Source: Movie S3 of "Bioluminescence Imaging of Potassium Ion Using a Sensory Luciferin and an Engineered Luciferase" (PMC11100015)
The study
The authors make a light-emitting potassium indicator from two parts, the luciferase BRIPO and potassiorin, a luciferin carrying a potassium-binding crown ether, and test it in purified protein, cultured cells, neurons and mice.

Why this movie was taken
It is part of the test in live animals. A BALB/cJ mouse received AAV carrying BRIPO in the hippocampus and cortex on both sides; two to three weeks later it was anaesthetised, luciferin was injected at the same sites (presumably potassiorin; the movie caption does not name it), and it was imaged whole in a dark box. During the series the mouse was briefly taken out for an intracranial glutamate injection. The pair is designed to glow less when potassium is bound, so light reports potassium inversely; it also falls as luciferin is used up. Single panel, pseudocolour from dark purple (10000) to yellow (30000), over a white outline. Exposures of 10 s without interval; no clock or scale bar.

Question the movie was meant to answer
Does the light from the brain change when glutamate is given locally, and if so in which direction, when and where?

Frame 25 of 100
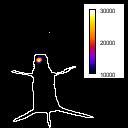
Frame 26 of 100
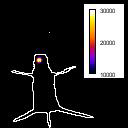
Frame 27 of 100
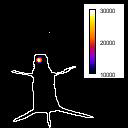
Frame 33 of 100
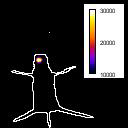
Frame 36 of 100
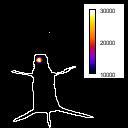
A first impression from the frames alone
Slow, fully reversible brightening of the brain focus during the glutamate series. Frames: light above the display floor is steady to about 3% at first. It starts to rise at about frames 20 to 24, stays about 20 to 30% above the early level from about frame 30 to 41, and is back at that level by about frame 55, where it stays. Core and flanks rise and fall together. Established: the pair glows less with potassium bound, and glutamate-depolarised neurons lose potassium. Inference: a cytosolic reporter in neurons that lose and regain potassium would give this sign and shape, with Na+/K+-ATPase recovery setting the minutes-long fall. The size is uncertain because the display is compressed, has a raised floor and nearly saturates in the core. Redistributed luciferin, pH, oxygen or blood volume could also brighten the focus.

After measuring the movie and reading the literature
Mouse brain glow rises then falls after glutamate
In one mouse filmed during a glutamate injection, the glowing potassium sensor in the brain brightens by about a tenth over two minutes and returns to its starting level some five minutes later, which the authors already plot as the average of five mice.

What could not be tested comes first. No vehicle injection, receptor blocker, pH or pump test was found for the mice, and no control mouse movie is supplied. The cause of the brightening is therefore inferred; the brightening itself is seen, once, in one mouse.

It is real. With colours read back through the movie's own bar, the focus is steady for 18 frames (CV 1.7%), begins to rise near frame 19, is full by about frame 30, starts down near frame 39 and is level again by about frame 58. All 12 peak frames lie above all 63 frames before and after, and 28 of 28 focus pixels rise against the early frames. The drawn outline and bar never change. Both sides of the focus rise equally once a small lasting shift is allowed for. The first reader's 20 to 30% measures light above a floor of 10000. In counts the rise is about 9%, or roughly 10 to 14% allowing for the clipped core. A simple scaling does not match the width of the focus, so this size is approximate.

The paper already reports it. The text says five of five potassiorin mice brightened and cites this movie. Figure 5d plots stimulus near 150 s, a peak at 300 to 350 s, return by about 540 s, and individual maxima of about 1.09 to 1.17. Six mice given DTZ dip slightly on average. Nothing in the supplement adds to the mouse experiment.

The best explanation is the authors' own: glutamate makes neurons lose potassium, quenching is relieved, and the light falls as potassium returns. Direction, DTZ control and timing agree, and the sensor behaves so in cells: 9 of 9 regions brighten in each cell movie, and cells dim in high potassium. In cultured neurons another potassium sensor fell within 200 s of glutamate and recovered in about 400 s; others saw neuronal potassium fall in living mouse cortex during depolarization or seizure. I put it at 60 to 65%. Movement of potassiorin within tissue is the main rival, because DTZ is a different compound.

'Fully reversible' needs care. The plotted curves are corrected for luciferin decay, the group's earlier protocol rescales whole stacks, and this baseline drifts only about 1% in 100 frames; that this movie was corrected is inferred. In Movie S1, 8 of 9 regions end below their start. The pump idea is untested. Overall: a real observation, already published, with its size inflated by the display.

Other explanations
1. Changed distribution or access of potassiorin after the 500 nL injection, or handling and temperature: about 20%. For: no saline injection described; DTZ is another compound and controls only partly for this. Against: DTZ mice do not rise on average. Test needed: vehicle in potassiorin mice; not available.
2. pH or another ion acting on the pair: about 10%. Active neurons acidify, minimum about 2.2 min in bicuculline cultures (PMC11178854). No pH test of the pair in the SI figures or passages read. Sodium also quenches (67 mM), so sodium entry would dim, not brighten.
3. Blood flow, oxygen or motion alone: about 5%. The authors name movement and blood flow for DTZ changes. These should act on DTZ mice, which dip. The 0.15 px shift lasts while the light returns.
4. Decay correction or display artefact for the existence of the peak: under 5%. A single exponential cannot make a bump; display does inflate its apparent size.

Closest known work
PMC11100015 (opened): source; Fig. 5d is the same rise and fall, averaged over 5 mice. Nothing is left as new in the observation.
PMC6331434 (opened, passages): nearest outside paper. KIRIN1 in cultured rat cortical neurons; 30 s glutamate, 15% drop within 200 s, near baseline in about 400 s. Same direction and time scale; differs in culture and fluorescence.
PMC12456824 (opened, passages): RGEPO2; glutamate in culture -48%, peak 72 s; kainate seizures in mouse cortex -52%.
PMC11178854 (opened, passages): neuronal K+ decrease in mouse cortex in peri-infarct depolarizations.
PMC9270435 (opened, passages): same laboratory's calcium luciferase; stacks rescaled by a single exponential; motion and blood flow named as artefacts.

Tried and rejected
- A step from repositioning: the shift lasts, the light is transient, and a ramp fits better.
- Spread toward the midline: right columns rose more against early frames (16% against 8%), but equally (11.3%) against post frames.
- Lasting change after the response: 22899 before, 22752 after (-0.6%), not interpretable if decay-corrected.
- Fixed display change: bar and outline are constant.
- HEK movies as controls for the brain: not comparable. In Movie S1, 8 of 9 regions end below their start (0.75-0.93), so a full return is not assured by the sensor or by correction in every recording.
- Single-scale model of the peak: fits zones but not width or light above the floor.

